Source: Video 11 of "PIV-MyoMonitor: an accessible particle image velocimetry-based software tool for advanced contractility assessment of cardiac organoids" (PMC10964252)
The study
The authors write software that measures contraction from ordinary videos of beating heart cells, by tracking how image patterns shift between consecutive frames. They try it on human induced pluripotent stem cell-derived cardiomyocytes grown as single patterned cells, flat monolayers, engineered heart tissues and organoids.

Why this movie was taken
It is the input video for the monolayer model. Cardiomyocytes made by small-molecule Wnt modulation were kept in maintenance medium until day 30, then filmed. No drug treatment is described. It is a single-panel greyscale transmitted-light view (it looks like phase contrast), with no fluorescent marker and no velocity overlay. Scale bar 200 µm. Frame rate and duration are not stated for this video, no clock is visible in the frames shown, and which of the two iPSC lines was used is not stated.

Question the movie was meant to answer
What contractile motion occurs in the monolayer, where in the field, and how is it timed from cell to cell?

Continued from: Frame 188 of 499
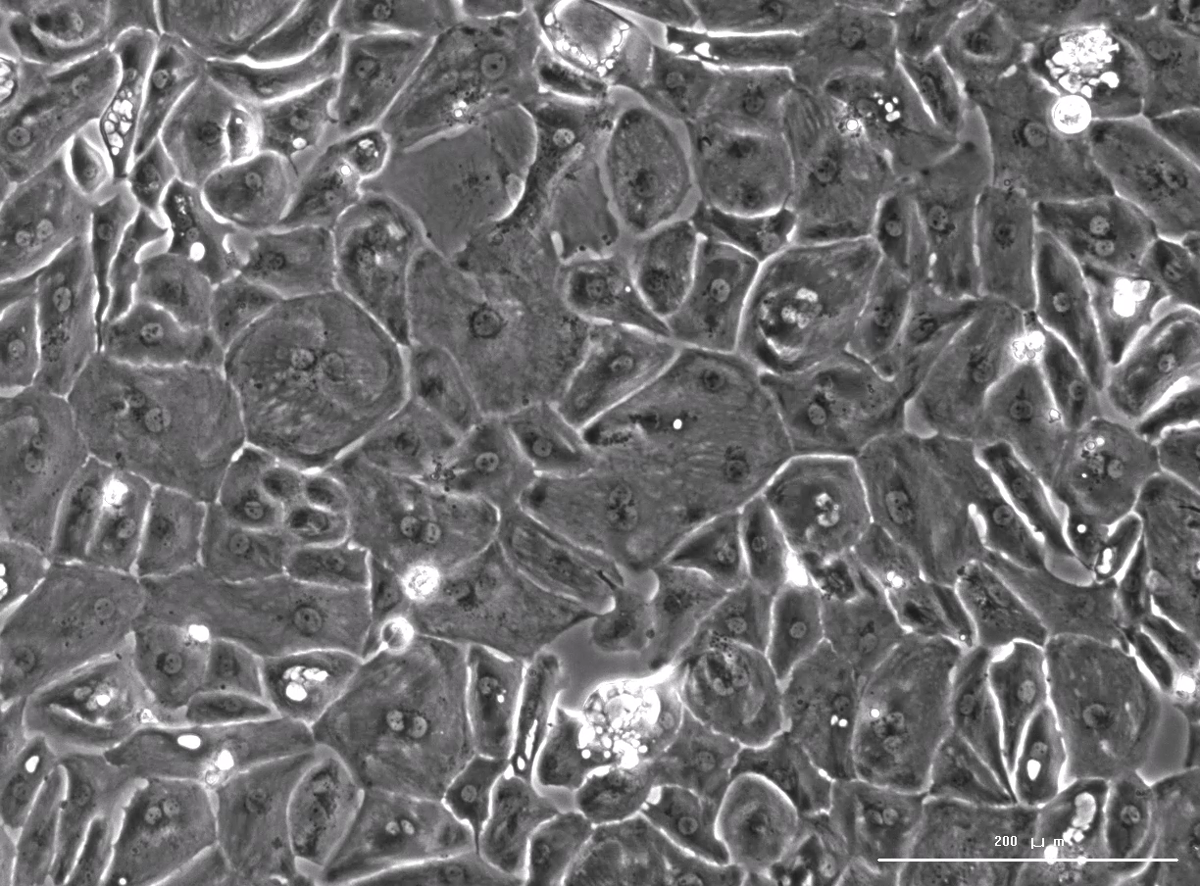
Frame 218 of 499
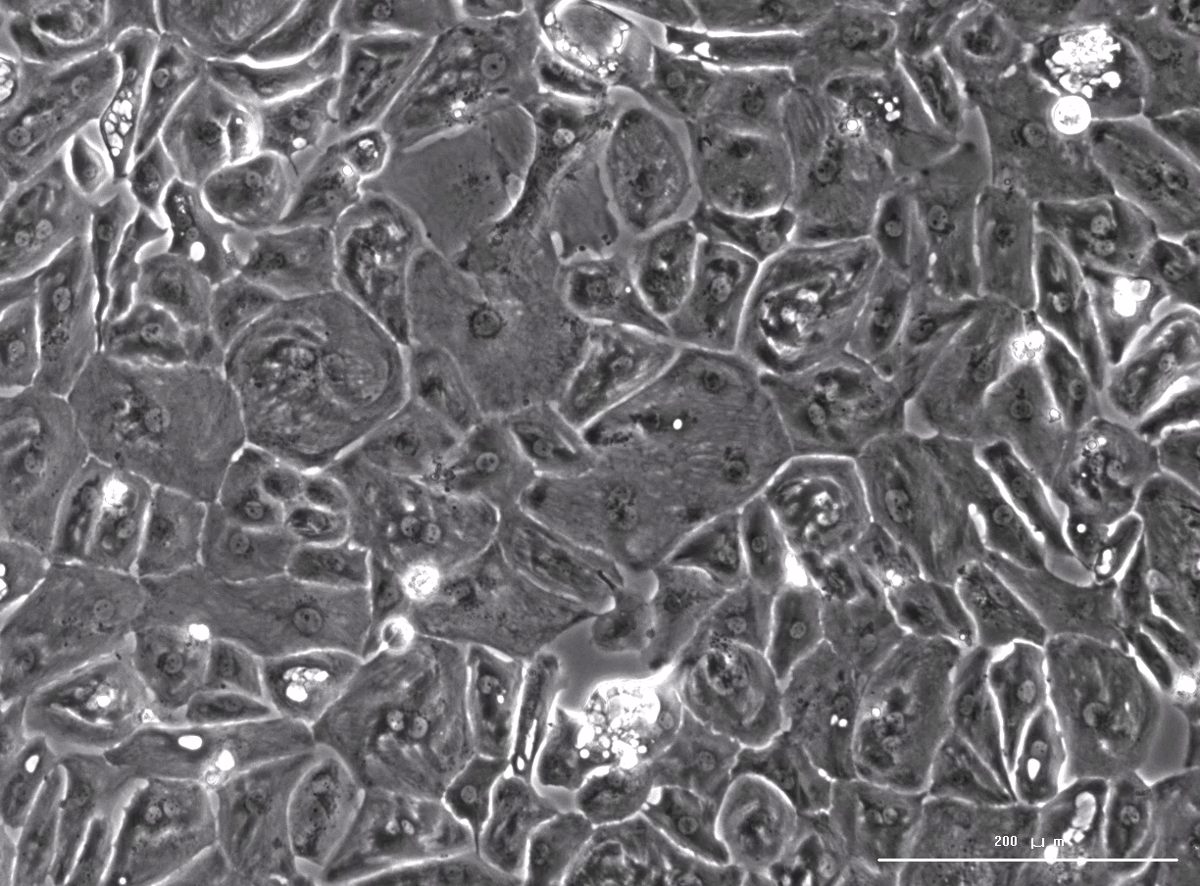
The monolayer finishes relaxing from its fifth beat, rests, and fires a sixth on schedule. The cell bordering the gap, still strongly folded at 188, lets go by 189 to 190, and remaining texture fades by about 193. The spread cardiomyocytes then hold their resting texture through 213 and are contracted across the field by 218. Five onset-to-onset intervals average about 36 to 37 frames, so a single dominant pacemaker fits, with no sign of rate drift.

The refractile bodies twitch by themselves in this pause: the one beside the gap at 194 to 195 and those at the upper and left edges between about 205 and 212. The last of these come only a few frames before the sheet fires, but the earlier ones do not bring the beat forward, so they are unlikely to pace it.

The folds differ in form. In the multinucleate cell, the rounded cell below it and the large polygonal cell on the left, they curve around the nuclei, probably because myofibrils wrap the cell and pull against anchored edges. The flat, spread cell beside the rounded one instead gains faint streaks along its length, suggesting more parallel myofibrils. It may therefore be a weakly shortening myocyte. The broad central cell again barely deforms.

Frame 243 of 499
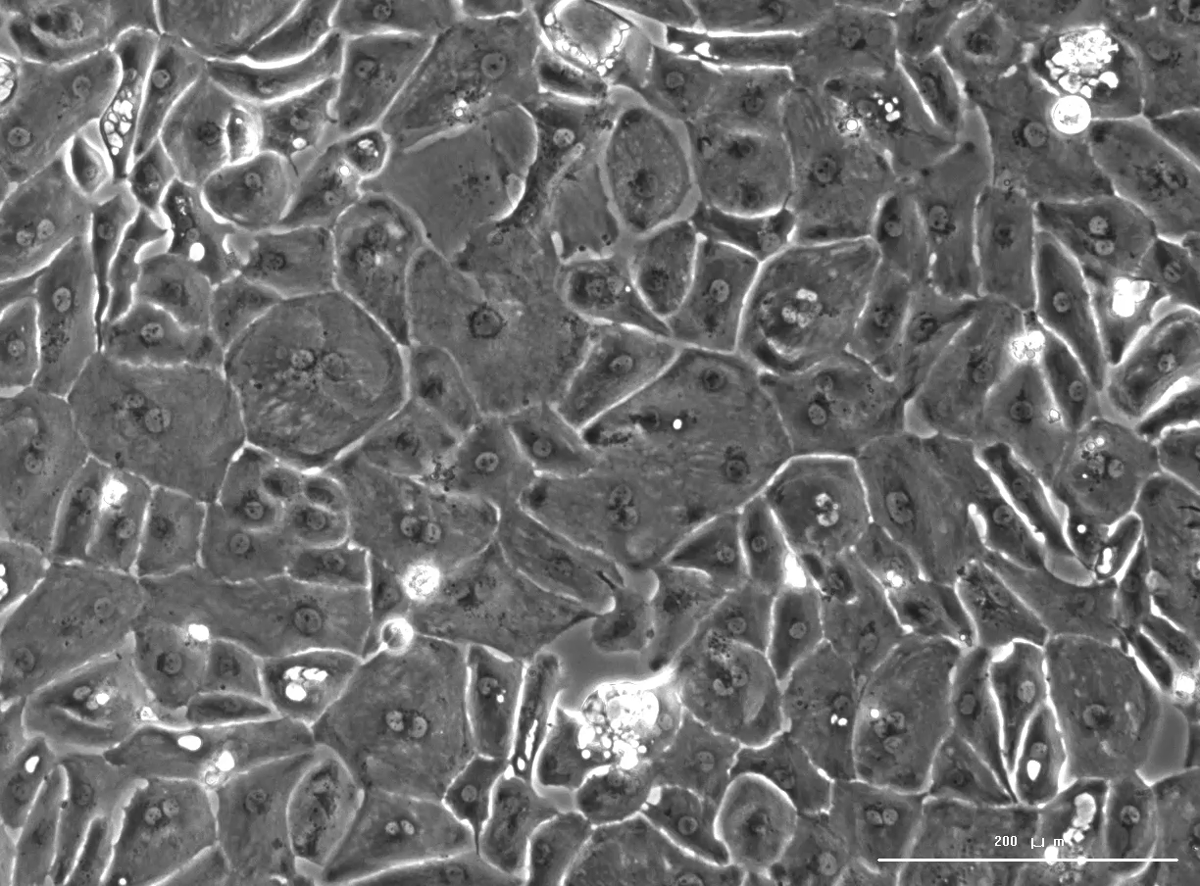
The monolayer ends its sixth contraction and returns to rest. The multinucleate cell right of centre, the rounded cell below it and the cell bordering the gap stay strongly folded around their nuclei from 218 to 222, then lose most folds by 226. Slight residual bunching fades by about 231, and the spread cells stay quiet to 243.

In these cells, part of the contraction is held shortening, followed by fairly quick recoil. The action-potential plateau probably sustains calcium entry during the hold. As calcium then falls, thin filaments switch off cooperatively, so tension can drop steeply before a slower elastic tail.

The refractile bodies again act alone: the one beside the gap twitches at 235, about 20 frames after onset, and those at the left and upper edges at about 241 to 243. The spread cells do not answer.

The broad central cell keeps its fine streaks both during the beat and at rest, so they are standing structure, probably myofibrils or stress fibres, rather than contraction folds. At the established rhythm, the next onset should come around frames 249 to 256.

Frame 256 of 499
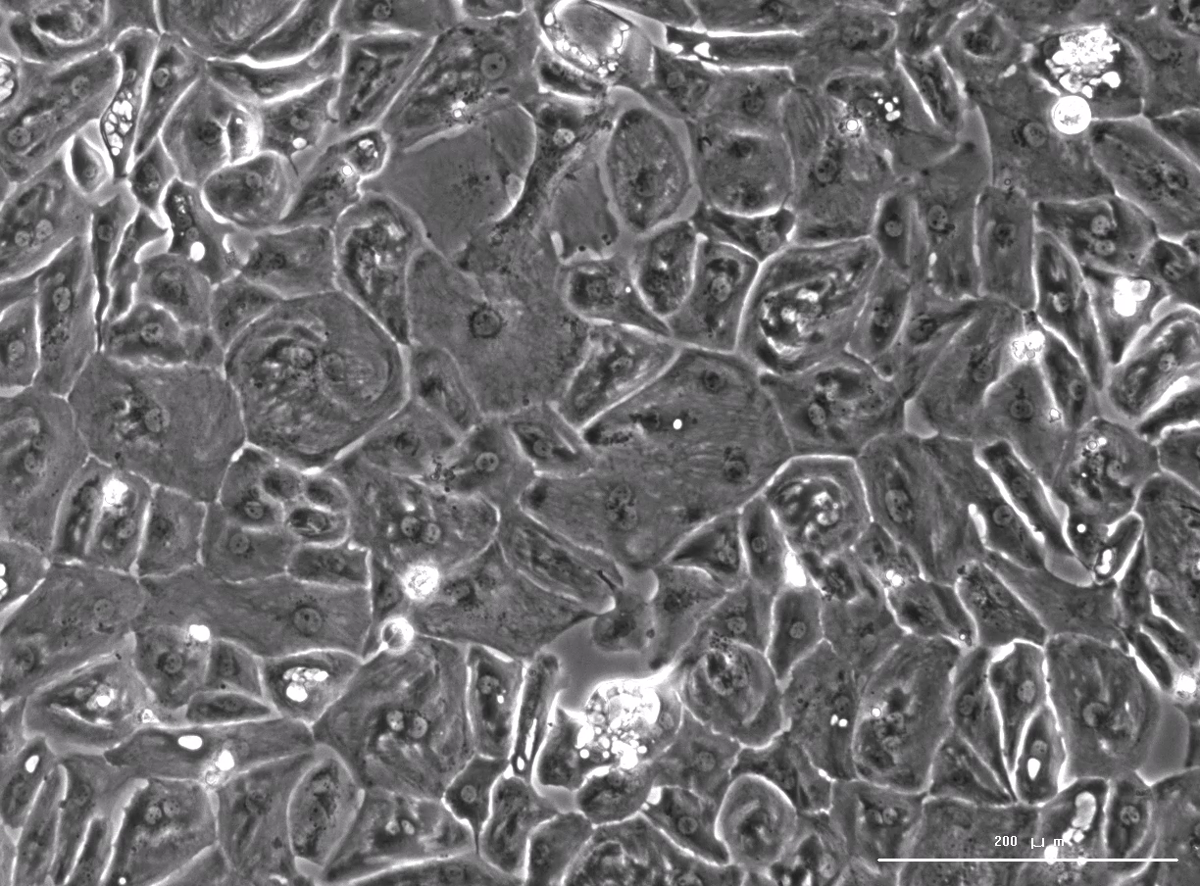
The monolayer fires its seventh beat on schedule and is still shortening or holding. The spread cardiomyocytes rest through about frame 247, show at most a faint change at 249, and are clearly contracting across the field by 252. Six onset-to-onset intervals now average about 36 to 37 frames, so pacing stays regular.

This beat shows the rise itself. In the multinucleate cell right of centre and the rounded cell below it, folds around the nuclei keep deepening from 252 to 256. The large polygonal cell on the left is full by about 255, and the granular cell near the right edge by about 254. The rise therefore takes roughly three to six frames, depending on the cell.

Shortening probably outlasts the electrical upstroke because cross-bridges need time to cycle against anchored edges. In other iPSC-cardiomyocytes, missing T-tubules make calcium release spread inward from the cell surface [PMC10060306], which could contribute here. The broad central cell again barely deforms.

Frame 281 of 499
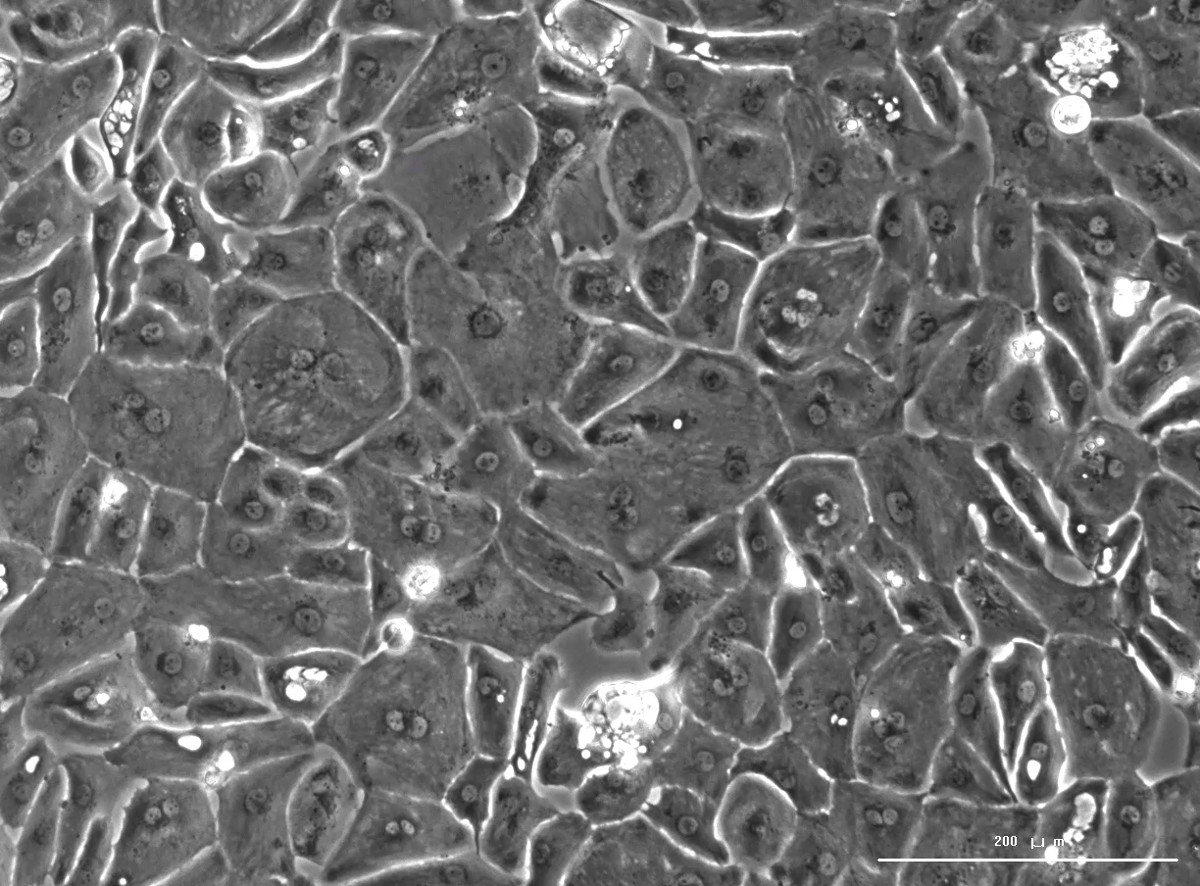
The monolayer relaxes from its seventh beat and returns to mechanical rest. At 260 the multinucleate cell right of centre, the rounded cell below it and the cell bordering the gap are still strongly folded, whereas the large polygonal cell on the left has already lost most of its folds. By 264 all have lost most of their folds. Slight residual texture fades by about 269, and the spread cells stay quiet to 281.

This repeats the sixth beat's sequence of sustained shortening, steep release and short tail, so the hold is probably a stable property of the slower cells rather than a one-off.

The refractile bodies stay out of step. The one beside the gap gives a weak twitch at 263, just after the sheet relaxes, and those at the left and upper edges twitch at about 275 and 281.

In the rounded cell, the clustered nuclei shift by only about a micrometre while the surrounding cytoplasm folds and spreads. Myofibrils around them probably pull from opposing sides, so forces largely balance and produce local deformation with little net displacement. At the established rhythm, the next onset should come around frames 285 to 289.

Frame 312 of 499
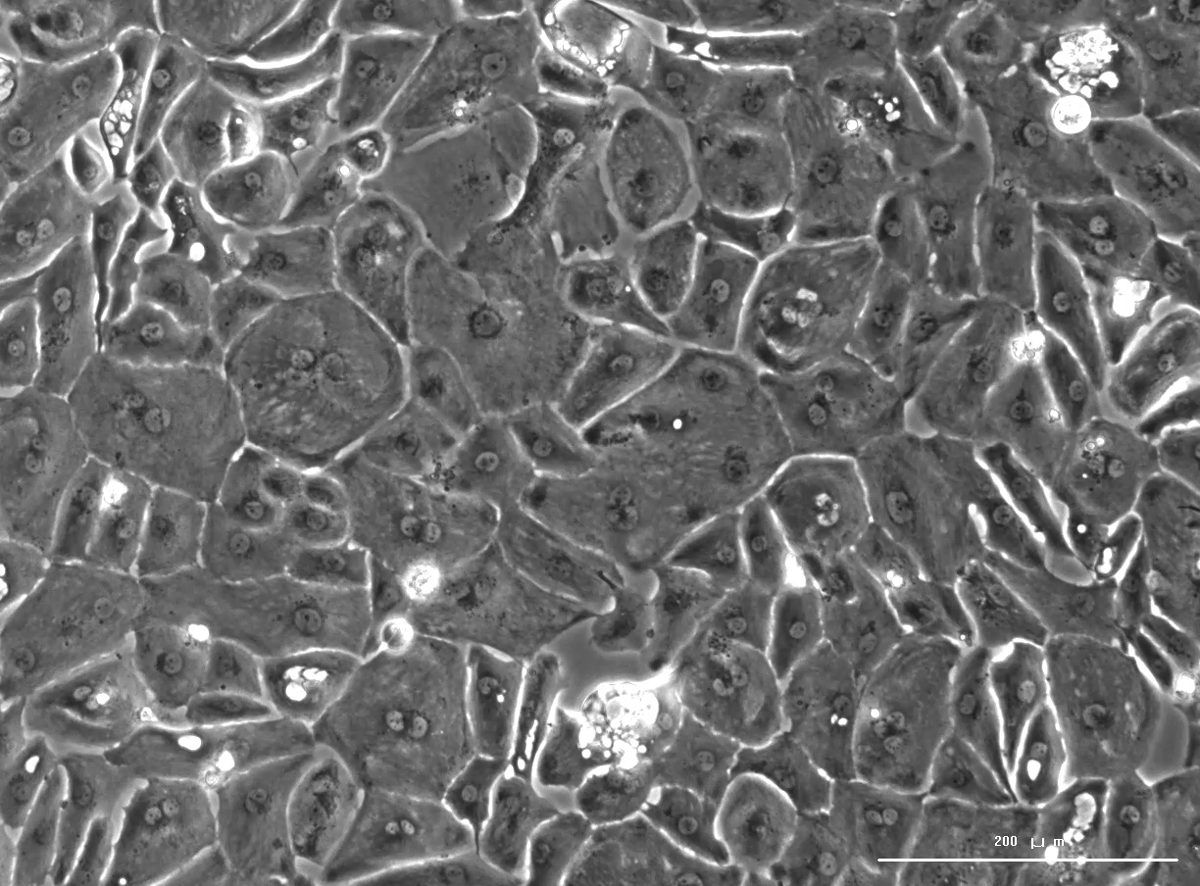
The monolayer fires its eighth beat on schedule and returns to rest. The spread cardiomyocytes are quiet at 286 and contracted across the field at 291. By 297 the multinucleate cell is about one third folded, while the cell bordering the gap is still mostly contracted and lets go by 299; they are still from about 302 to 312. Seven onset-to-onset intervals average about 36 to 37 frames, so the dominant rhythm neither drifts nor drops a beat.

The flat cell directly beneath the multinucleate one also bunches around its nuclei, so it is probably a contracting myocyte, while the fan-shaped cell nearby changes only weakly. The spread cell beside the rounded one again gains lengthwise streaks, supporting weak shortening along parallel myofibrils.

The long pause probably lets calcium channels recover and SERCA refill the sarcoplasmic reticulum. Peak folding has varied by only a few percent over eight beats in the cells followed, without strong-weak alternation, so refilling is probably complete at this rate. The refractile body beside the gap is less regular: it twitches at 284 to 289, just ahead of and into the beat, and again at 310.

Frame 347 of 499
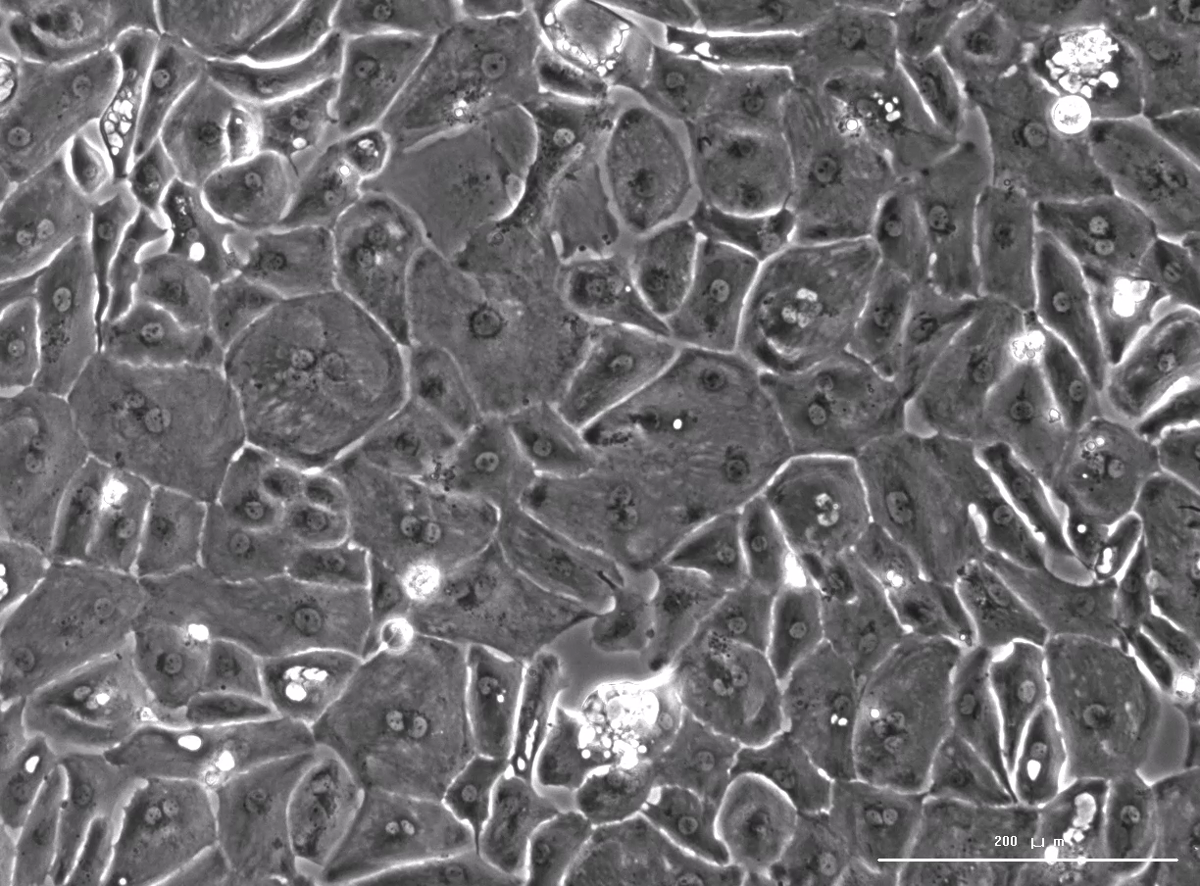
The monolayer fires its ninth beat on schedule and recovers. The spread cardiomyocytes are at rest through 324, contracted across the field at 329 and largely smooth again by 335. Residual folds in the cell bordering the gap and the rounded cell below the multinucleate one then fade, and the spread cells are quiet to 347. Eight onset-to-onset intervals average about 36 to 37 frames, so the pacemaker holds its rate.

The tapered cell beside debris near the right edge also bunches around its nucleus, so visible shortening is not confined to rounded, multinucleate cells. Conversely, the broad central cell appears to hold several nuclei yet barely deforms. Nuclear number therefore does not predict movement here; myofibril layout, thickness and anchorage are likelier determinants, though cell identity remains untested.

At 347 the resting texture closely matches 312, so repeated beating leaves no visible remodelling or lingering contracture, consistent with adequate calcium clearance and ATP supply. The refractile bodies may be less fortunate: those at the upper and left edges twitch alone at about 317 to 320, and the one beside the gap weakly at 341, as might be expected of calcium-overloaded cells.

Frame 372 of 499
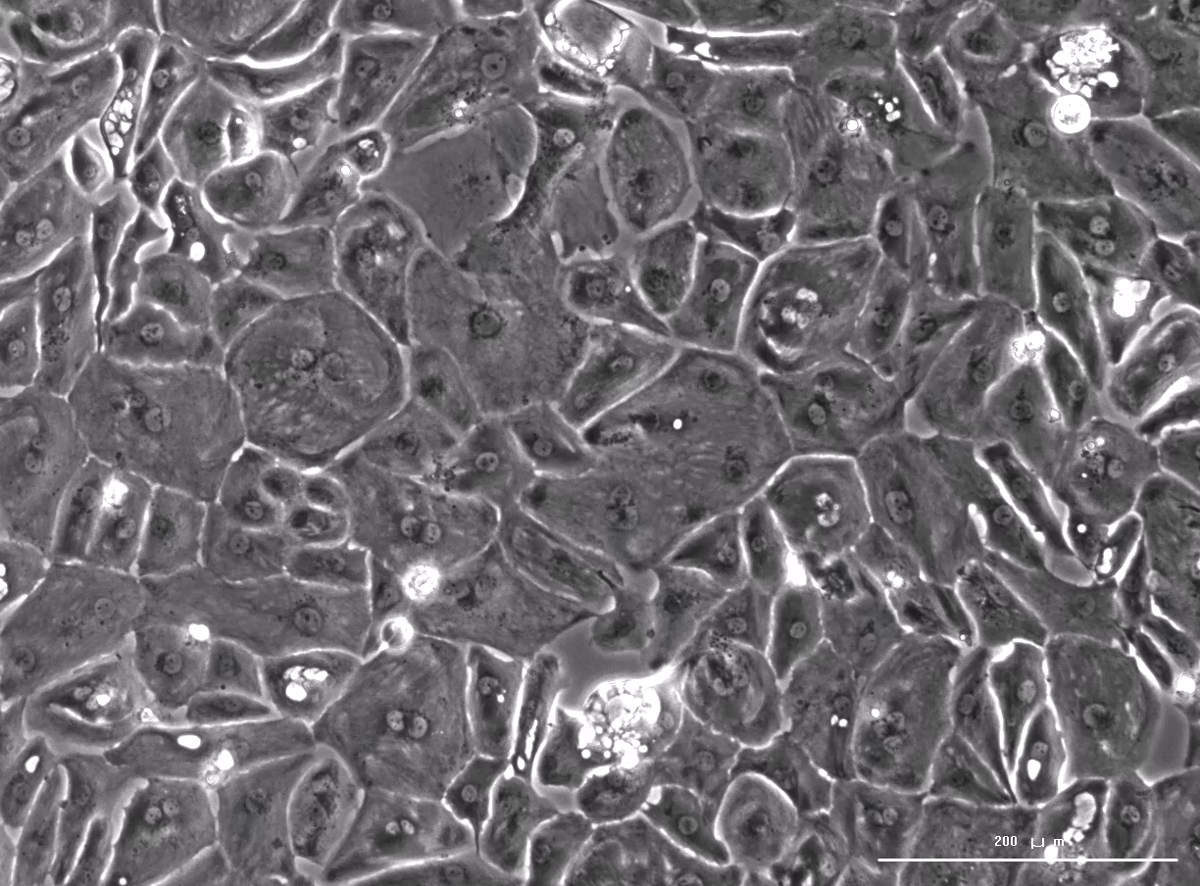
The monolayer fires its tenth beat on schedule and is partway through relaxation. The spread cardiomyocytes are at rest through 359 and contracted across the field by 364. At 372 the large polygonal cell on the left is nearly smooth, but the cell bordering the gap is still strongly folded, and the rounded cell, the spread cell beside it and the flat cell beneath the multinucleate one are about half relaxed. Nine onset-to-onset intervals still average about 36 to 37 frames. In the preceding pause the refractile bodies at the left and upper edges twitched alone at about 351 and 355.

The staggered finish recurs. From 364 to 368 the multinucleate cell right of centre and the rounded cell below it deepen their folds, while the granular cell near the right edge and the large polygonal cell pass their peak and begin to smooth. In other well-coupled heart-cell sheets, current through gap junctions evens out action-potential duration between neighbours. If that holds here, such cells probably differ downstream of voltage, in SERCA activity, troponin or myosin isoforms, or mechanical load. The plateau may thus sustain contraction generally without explaining why some cells hold longer.

